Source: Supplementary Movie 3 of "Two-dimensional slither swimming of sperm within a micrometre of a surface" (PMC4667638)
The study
The authors film live bull and human sperm in bulk fluid (ordinary bright-field and fluorescence microscopy) and right next to a glass surface (total internal reflection fluorescence, TIRF), and compare how the cells move in the two places.

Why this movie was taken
It shows bull sperm (label "Bull") at the glass bottom of a dish, in fields where several cells may be near one another. The semen was frozen, thawed and stained with SYBR 14, a green dye for live sperm. TIRF lights only a thin layer at the glass (here about 1.2 µm), and the signal falls off steeply with distance. The image is inverted and contrast-adjusted: dark means bright fluorescence, and a darker head is in general closer to the glass. Single panel; the caption says "videos", so several clips may be joined. The bull experiments described used raw semen (about 2 mPa·s), but the caption does not give the medium. Captured at 50 frames per second, played in real time; no clock. Many frames in the file are duplicates. Scale bar 20 µm.

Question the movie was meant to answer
How do the heads and tails of bull sperm move at the surface, and how does each cell's movement compare with that of its neighbours?

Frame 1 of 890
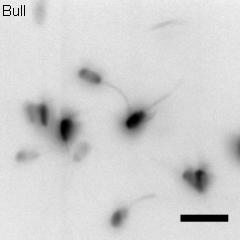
Bull sperm are single-purpose swimmers: a flat, paddle-shaped head packed with condensed DNA, a mitochondria-rich midpiece, and a long flagellum in which dynein motors slide microtubule doublets to make bending waves. In other work, sperm gather and swim along walls, where the glass changes the drag on head and tail. The experiment asks whether the glass also changes the beat itself, how the head rolls or slides, and whether close neighbours move alike.

SYBR 14 enters cells and binds DNA, so the nuclei dominate and the tails are faint. About ten heads lie within the thin lit layer, each roughly 9–10 µm long, but at different heights and tilts. The darkest ones, including the central cell, probably press nearest the glass, while the pale ovals sit higher. Narrow dark strips within some heads suggest blades tipped on edge, though overlapping cells could look similar. Two side-by-side groups, one of them heart-shaped, are probably paired heads in contact.

The flagella appear only as short curved lengths, and one arc has no visible head, so the rest of each cell probably lies above the layer. The heads point in various directions, with no common alignment. One frame cannot show who is swimming, or whether neighbours beat together.

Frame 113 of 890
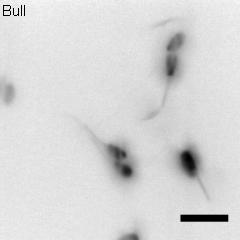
The sperm are swimming head-first, each pushed by the beating flagellum behind it, and some now travel in file. One follower moves faster than the cell ahead and closes the gap until their heads nearly touch. On a separate, roughly opposite course, what looks like one dark sperm with a doubled tail comes to show a second, paler head at its rear, so two sperm had probably been swimming overlapped. Their tails now run back together. Contact or flow between cells could hold such files together, but chance overtaking on a shared path would look the same. The cluster of neighbours seen earlier has left on a broadly common heading.

The cell at lower right stays dark, so close to the glass, and creeps only about 7 µm while others cover tens of micrometres; its head probably drags on or sticks to the surface. In the swimmers, dark patches shift within heads that keep a broad outline, so the flat blades probably tilt slightly or change height rather than turn over. Both heads of the first file darken, then pale together, but that is too little to show synchrony.

The headless arc has not moved, so it is probably stuck material rather than part of a swimmer. A second fixed arc lies where the follower's tail seems to bend.

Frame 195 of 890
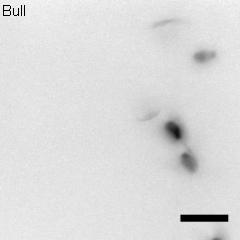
The second pair of sperm turns from a staggered file into a side-by-side formation, swims past the slow cell and leaves together, beating nearly in step. Through about two swings of roughly 0.4 s each, one head yaws and returns within about 0.1 s of the other, and where both tails show they slope and curve alike. Flow or contact between such close neighbours could align the beats, although two cells with similar rhythms could also match over so few cycles. Their dark heads stay near the glass. A third sperm from below briefly runs alongside. The first file also leaves, its heads overlapping as the follower keeps gaining.

The slow "cell" needs correcting: it now resolves into two sperm. A dark head moves away from a paler one, its tail trailing back toward its neighbour, while the paler head stays put, probably attached. The mover may have lain over it from the start or arrived during the encounter, so overlapping fluorescence probably contributed to the earlier darkness. It travels more slowly than the departed pair.

The arc at the follower's tail remains after that cell has gone, supporting stuck material.

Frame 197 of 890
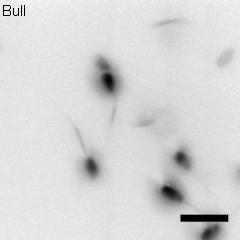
The sperm have not swum into this arrangement. Bull sperm advance only a few micrometres in two frames, so the simultaneous appearance of several heads and tails points to a cut to another moment. The upper arc keeps its place, so this is probably the same field, but no swimmer's path can be carried across the cut.

In the new group, two sperm sit in file, head against head, the rear one much darker and so probably closer to the glass. Its flagellum runs backward within the lit layer for roughly 15 µm, so at least that stretch lies near the surface. Another sperm nearby points almost the opposite way, while two staggered cells lie at similar angles with their faint tails trailing the same way. Neighbours therefore share orientation only locally; contact, flow or chance could do this, and their beats cannot yet be compared.

The lower arc is shifted and tilted by a few micrometres, so it is perhaps tethered material rather than rigidly stuck, as I suggested.

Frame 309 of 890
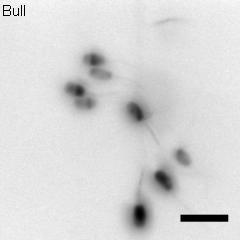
A travelling group of sperm crosses the layer beside the glass, bunches up, then fans out without breaking its common heading. The cells enter nearly in file, their heads overlap beside the lower arc, and four emerge side by side, covering roughly 35 µm in the last second. Their faint tails trail the same general way, but their heads differ in darkness and banding, so their tilt or height differs even between close neighbours. Hydrodynamic or contact coupling could keep them together; shared direction does not show synchronized beats.

An oncoming sperm meets the group, slows, and most likely is the one that emerges still heading the other way, at about 50 µm/s. Proximity therefore does not force alignment.

In the earlier file, the darker rear sperm slides past the paler one and swims off. The paler cell then drifts only about 4 µm in 0.8 s before it too swims away, at about 50 µm/s, as a loosely attached cell might when it comes free.

Of the two staggered cells, the paler stays put, probably attached, while the darker creeps about 6 µm, perhaps held back by adhesion. A later swimmer passes them on the group's heading. The lower arc pivots between moments, supporting a tether.

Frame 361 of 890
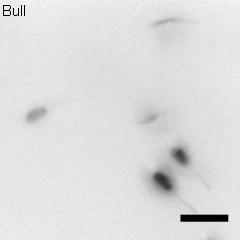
The travelling group divides into two side-by-side pairs, which fan apart yet keep swimming at nearly the same speed, about 45–50 µm/s, until they leave. Cohesion is stronger within pairs than between them, as contact or flow coupling could produce, though similar speeds and headings would also suffice. All these heads fade toward the same side, through either rising cells or weaker illumination there.

A lone follower averages about 40 µm/s on a curving path, so company is not needed for progress, but it does not swim steadily. It nearly halts for about 0.1 s, then surges. The opposed sperm behind it, which had been swimming at about 50 µm/s, stops over the same moment, moving only about 1 µm in 0.12 s, and also surges away, its head first paling and then darkening again. Their tails lie close together, so brief tail contact could have held both; uneven progress within each beat is the alternative. The follower's head pales, darkens, then shows a narrow dark band, probably as it rocks.

The two remaining sperm hold position. The paler head darkens and its tail enters the layer, so it probably settles or tilts toward the glass. Their visible tail segments then lie parallel and hardly change shape: alignment here reflects attachment more than coordinated beating.

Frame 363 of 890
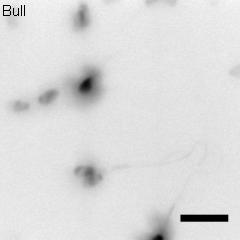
The sperm did not swim into this arrangement. Every cell is replaced within two frames and both persistent arcs are gone, so this is a cut, this time probably to a different field, and no earlier cell can be followed into it.

In the new group, two or perhaps three heads overlap in a cluster with patchy fluorescence, so they are probably touching or stacked, with their blades at different heights or tilts. From it, one faint flagellum, possibly two lying close together, runs back about 40 µm, gently curved. That is most of a bull sperm's tail, so here nearly the whole flagellum lies near the glass, unlike the short lengths seen before. A cell below shows a similarly long tail, whose far end curves close to the cluster's.

Nearby, three heads form a rough line, but one is far darker, with a compact core that suggests part of its blade presses against the glass. Their closeness does not yet show shared movement or beating.

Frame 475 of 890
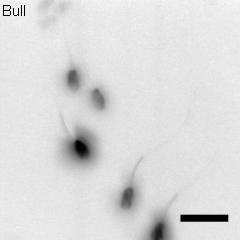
Bull sperm here travel as loose pairs and files, each cell driving itself. The dark cell and the two ahead of it swim off in file, so its closeness to the glass does not pin it. The overlapping cluster separates into what appear to be two sperm that swim apart before leaving, so their contact was temporary.

A new pair swims in and covers about 60 µm on parallel curving paths, mostly 16–23 µm apart. Their heads yaw by about 25–40° at just under two swings a second, and through two to three swings the second cell trails the first by only about 0.1 s, their tail bases often bending similarly. This is good evidence of closely matched beats, perhaps held by flow coupling. However, a lone swimmer some 30–45 µm away swings at nearly the same tempo, so similar natural rhythms could also match for this long.

Another pair shows the opposite: the leader slows and its follower draws level, then passes. Their heads and a nearby swimmer's darken and pale over short distances, probably by tilting or changing height, although uneven illumination may contribute to slower changes.

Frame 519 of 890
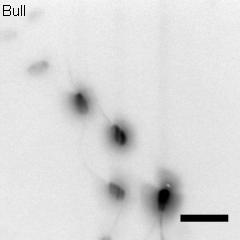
Neighbouring sperm keep a common heading while progressing at their own rates. Over about 0.9 s, the two file cells advance roughly 10 and 17 µm, so the leader opens the gap from about 14 to 21 µm, while the sperm beside them covers about 23 µm. Each flagellum evidently sets its own pace, and any coupling between these cells is loose.

Both file heads darken, the leader's first; the follower's then pales while the leader's splits into two dark bands. They probably tip or roll toward the glass similarly but not in step. The third sperm's head fades into stripes as it swings from side to side, its tail base swinging too, perhaps as lateral beating rocks a tilted blade; no complete roll can be established.

The paired swimmers' tail bases still slope alike as they reach the field edge, modestly supporting matched beating. A very dark oncoming sperm swims past at about 30 µm/s without turning to join the others, so neither proximity nor closeness to the glass imposes alignment.

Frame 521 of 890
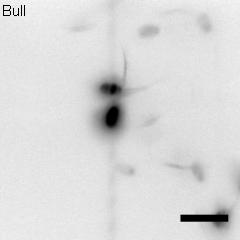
Bull sperm did not swim into this arrangement: every head is replaced at once, so this is another cut and no earlier path carries over. A faint arc lies within a few micrometres of where the lower arc of the first clips lay, so this may be that field again at another moment, or a different field with similar stuck material.

In the new group, two sperm lie about 12 µm apart with their dark heads close to the glass but nearly at right angles. The lower head's likely flagellum passes beside the rear of its neighbour and stays within the lit layer for about 15 µm. The upper head's tail runs off sideways, so these flagella probably cross or nearly touch, which would allow contact without shared heading. The upper head is banded and trails two fine strands, so it could be one tilted blade with a tail blurred by its beat, or two overlapping sperm.

The surrounding heads are mostly pale and variously oriented, some narrow, so they probably sit higher or tipped on edge. One has a tail segment sharply angled to its head, perhaps a strong basal bend or a neighbour's tail crossing. Who is swimming, and whether beats match, cannot yet be judged.

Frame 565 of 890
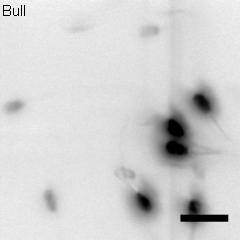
The close pair separates, so touching distance did not make these sperm share a course. The dark cell and its banded neighbour swim off nearly at right angles, both at about 45 µm/s. The banded head resolves into one sperm with a single tail and pales as it leaves, probably rising or tilting. The dark cell stays near the glass while its head yaws from side to side and its tail base swings, as expected when a lateral beat rocks the head.

Three dark sperm swim in together. Two overlap as one mass, then separate into heads at different angles, while the third keeps pace alongside. Their similar travel suggests contact or flow coupling, but the differing head angles argue against tight synchrony. Two other sperm enter heading against the dark cell, without alignment.

Several pale cells hold position, probably attached. The sharply angled tail keeps its shape beside its fixed head, so it is more likely a static bend or stuck tail than active beating.

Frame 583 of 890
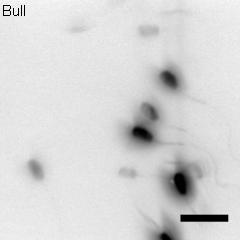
The three sperm that travel together now give the strongest evidence so far for coordinated beating. As they advance about 12–17 µm in roughly 0.36 s, their heads swing toward a shallower angle and back, in nearly the same order; the outer one leads the other two by only about 0.08 s. The two closest flagella slope together, bow together, then flatten together, staying almost parallel while the third follows a similar sequence. I took the differing head angles as evidence against tight synchrony; the swing itself looks nearly in step. Flow or contact could lock these beats, but a separate follower swings similarly while covering only about 11 µm, so similar beat rates may contribute, and one sweep cannot prove lasting synchrony.

Their heads do not change alike in height or tilt. All three pale, then two darken again while the nearest neighbour stays pale and striped. These heads keep a broad outline, so the flat blades probably lift or tilt slightly rather than roll over; the lower head's two lobes also become one oval. The dark oncoming sperm keeps its opposite course.

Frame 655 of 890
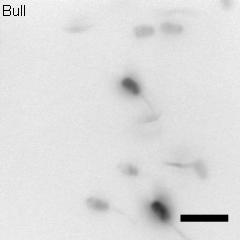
The three travelling sperm keep a common heading and nearly one beat tempo, but not one phase. Through two further swings, each lasting about 0.4 s, the outer two heads turn within about 0.06 s of each other. The middle head runs about 0.1 s late, roughly a quarter of a beat, then gains back part of that delay. This lag explains why its head can stand steep while its neighbours' are shallow. A lag that stays bounded over successive beats suggests coupling through flow or contact while the nearest two are still 13–14 µm apart and the third drifts outward. Similar natural rhythms remain possible, because the separate follower swings at nearly the same rate.

All three heads pale as they leave, but the middle one darkens first, so height or tilt is individual. The follower falls behind, at about 32 µm/s against 45–50 for the group, and its head splits briefly into unequal bands, as a rocking blade would. It swims past the attached, sharply angled cell without dislodging it. A new pair enters side by side but spreads from about 20 to 26 µm: another shared heading without a fixed formation.

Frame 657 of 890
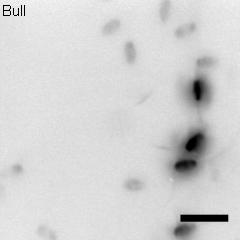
Bull sperm could not have swum into this arrangement: every head and tail is replaced within a frame, so this is another cut, probably to a new field, and no earlier path carries over.

Three sperm now hold their heads very close to the glass, much darker than most of their neighbours, and a fourth fairly dark head lies farther off. The lower two of the three are only about 10 µm apart, near enough for flow or contact to matter, yet their heads differ in angle by about 40°. The upper head, about 22 µm from its neighbour, appears narrow, as a flat blade tipped on edge would. Its tail runs back toward that neighbour, so they may be in file, the rear cell close to the leader's flagellum.

The paler heads, variously oriented, probably sit higher, and the isolated short strand may be part of a tail whose head lies above the layer. The differing head angles could reflect different headings or different beat phases; motion must decide.

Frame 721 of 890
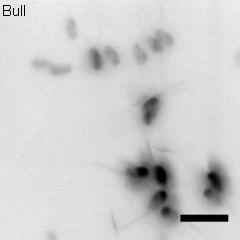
Bull sperm now travel mostly as small companies, while opposed cells slip past one another. The lower two close sperm were antiparallel: they separate in opposite directions, their tails briefly lying almost along one line, so their proximity reflected crossing paths. The upper head does lead the cell behind it, as suggested, but the gap opens from about 22 to 27 µm before I lose it.

Two pale sperm converge from 16 µm apart until their heads overlap, then continue in file at nearly 50 µm/s. Later, about six enter as a ragged row, advancing roughly 11 µm in 0.4 s with heads tilted alike. Flow or contact may hold these groups together, but beat locking remains unresolved.

A sperm on the row's heading covers about 50 µm, its head repeatedly darkening and paling, probably as it rocks or changes height. It now crowds against a cell arriving almost crosswise. The headless strand stays fixed, so it is probably stuck, not a swimmer's tail as I suggested.

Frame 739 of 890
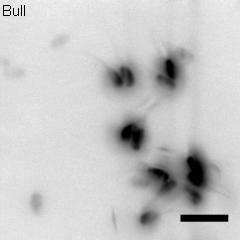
Bull sperm of the ragged row keep one heading while their heads fall out of step, which weakens the common head tilt I noted earlier. Its members advance about 11–15 µm in 0.36 s; the fastest comes into contact with a neighbour whose head darkens and stands steep while its own swings shallow. In the close pair, darkness shifts from one head to the other before both darken, so roll or height is individual even at contact distance. Ahead of them, an apparently single dark head opens into two side-by-side sperm, overlapped until then.

In the crowded area, courses cross without aligning. One dark sperm slips past a slower cell moving against it, covering about 16 µm and paling, probably as it rises or tilts. It then meets two overlapping sperm swimming almost crosswise to it, whose heads merge into one very dark mass, through overlap, closeness to the glass or both. A pale head left behind there stays put, probably attached.

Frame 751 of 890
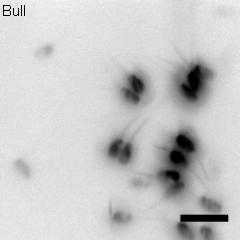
Two sperm in the side-by-side pair ahead of the row now beat alike: while covering about 8 µm in 0.24 s, their long flagella swing steep, then slanted, and end parallel with the same gentle curve. Both heads split into bands and pale together while keeping broad outlines, suggesting similar tilting or lifting. Contact or flow coupling at this spacing would explain it, but one sweep cannot prove locking. Behind them, two touching heads also tilt shallower together, darken, then pale, though the trailing side's head ends paler.

The other row pair moves faster, about 45 µm/s. Its pale companion closes in until their heads overlap.

The very dark mass resolves into two heads moving off with tails nearly parallel. Each remains dark, so both overlap and closeness to the glass contributed. The sperm that met them emerges pale and striped, still on its own course, as two others swim across nearby. Crowding does not impose one heading; matching appears within pairs.

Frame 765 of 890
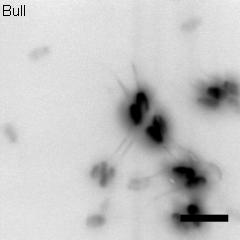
Within close pairs, the sperm's flagella keep matching, while each head still sets its own tilt or height. In 0.28 s, the side-by-side pair ahead of the row covers about 12 µm, and its long, closely spaced tails change together from curved to steep to nearly straight, staying roughly parallel. This extends the earlier match and favours flow or contact coupling, although similar beat rates could also suffice over so short a time. The touching pair behind it also keeps similarly sloped tails, but one head darkens well before the other, probably through separate tilting or approaches to the glass.

The two sperm from the dark mass advance together about 14 µm, until they lie only about 11 µm from that touching pair. Neither pair has turned, so coupling still does not impose a common course.

Two pale sperm each cover about 15 µm, one with its head rocking: lying higher in the layer does not mean swimming slowly. The pale cell near the crossing remains fixed.

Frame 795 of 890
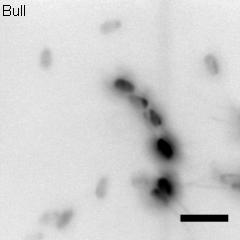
Sperm in two opposed pairs swim through each other: the touching pair and the pair from the dark mass pass side by side, their heads mix, then string out into a file of about four. Both pairs advance only about 3–5 µm in the first 0.2 s, but the outermost heads then draw apart at roughly 40–50 µm/s each. Contact, tail crossing or flow probably hinders them briefly without reversing them. I cannot assign the middle heads, so whether partners stay together is unresolved. A sharply bent tail segment persists behind them, perhaps crossing flagella rather than one beat.

The formerly side-by-side pair swims on about 27 µm, its heads overlapping and then separating as its tails leave the layer, so the matched beating cannot be followed further.

One pale sperm covers about 34 µm in 0.6 s, its head rocking, while another shifts only about 3 µm as its head turns upright, perhaps pivoting on a tether.

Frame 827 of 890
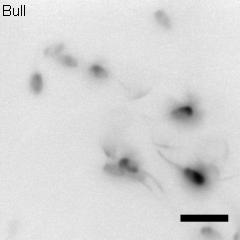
Opposed sperm pass through each other and each resumes its own course. The middle heads of the file overlap, then most likely swap places: one follows the leading cell onward while the other goes the opposite way after the very dark cell. Partners therefore probably keep a shared heading, though their spacing changes (about 19 to 13 µm in one pair, 23 to 28 in the other).

The very dark cell barely advances for about 0.2 s while an opposed pair crowds beside it, then swims off at about 40 µm/s; that pair speeds up too. Crossing tails or opposing flow probably hindered both, and released them without turning them.

The opposed pair's trailing tails stay roughly parallel and its heads pale together after showing separate bands, consistent with coupled beating but not proof. A pale sperm moves in beside them, while another converges on the leading cell until their heads nearly touch, so company can form as well as dissolve.

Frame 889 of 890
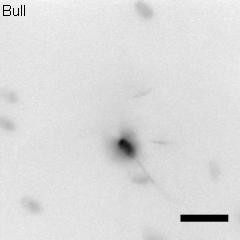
The paired sperm drift apart sideways while keeping pace and beat: the opposed pair's heads start about 6 µm apart, and over 0.84 s both cells swim at roughly 45 µm/s while the gap grows to about 13 µm. Through nearly two swings of about 0.45 s each, their heads yaw within about 0.04 s of each other and their visible tails stay roughly parallel. The beats keep step as the heads separate, so head contact is not needed; flow or tail coupling could explain it, though similar rhythms might last this long. The upper head darkens, pales and darkens again beside a steadier partner, so tilt or height remains individual. The very dark cell leaves on its opposite course.

A newcomer crosses alone, so its progress needs no partner. It moves at about 30 µm/s while that very dark cell passes nearby, then averages about 50 µm/s. Its very dark head therefore allows fast swimming close to the glass. The head shows two lobes, then a compact core, as its tail bends and nearly straightens, probably because the beat rocks the blade. It swims across a pale sperm that stays behind, shifting only about 2 µm, probably attached. This clip shows loose, temporary company within which beats can keep step while spacing changes.

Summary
Bull sperm propel a flat, DNA-filled head with a dynein-driven flagellum. Five clips (cuts near 3.9, 7.2, 10.4 and 13.1 s) show them beside the glass; the first two share a field, and the fourth may return to it. In the first, a side-by-side pair beats nearly in step around 2.4–3.3 s. In the second, a group bunches, fans out and divides into pairs by 7.2 s, moving at about 45–50 µm/s. In the third, a pair swims parallel paths, its heads swinging about 0.1 s apart. In the fourth, three sperm swing at nearly one tempo for about three beats (11.3–12.5 s), the middle one up to a quarter-beat late. In the last, pairs match beats around 14.8–15.3 and 16.8–17.5 s, and opposed cells pass through one another around 15.5–16.5 s. Heads darken, pale or become banded, probably by small tilts or height changes. Other sperm stay put, probably attached.

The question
Largely answered for these clips. Tracked swimmers' heads yaw side to side by roughly 20–40°, about two times a second, as their tail bases swing, and stay broad rather than turning edge-on. The study's bulk fluorescence clip shows heads turning narrow, so swimming at the glass looks flat and largely free of rolling. Dark heads travel tens of micrometres, and long tails stay within the layer (363, 739–777), so the beat lies largely along the surface. Several close neighbours beat at one tempo with small lags: about 0.04–0.1 s of a 0.4–0.6 s swing (123–165, 401–471, 563–625, 839–875). Spacing, head tilt and sometimes phase still vary, and opposed cells cross without aligning. Each match is followed for only about one to three swings, and separate cells swing at similar rates, so synchrony is shown but its cause is not.

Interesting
1. Opposed sperm slow during close crossings, then speed up without turning (765–827); another opposed couple halts for about 0.1 s and surges together (309–319). Tail contact or opposing flow could impede them. I am fairly confident of the slowing, not its cause. Comparing near misses with contacts would test this.

2. A pale sperm holds nearly still for about 0.8 s, then swims off at about 50 µm/s (221–273), while others stay attached as swimmers pass (583–655, 827–889). Adhesion may be reversible for some cells; this is tentative, because clear release rests mainly on one cell. Comparing dwell times on bare and non-stick-coated glass would test it.

3. Separate groups and lone followers often share a heading within a clip (309–361, 521–655). Residual flow, upstream swimming, chance or interaction could do this; in other work, bovine sperm swim in aligned, changing clusters in viscoelastic but not Newtonian fluid [PMC5466690]. Passive beads would reveal flow, and changing the medium's elasticity would test that alternative.

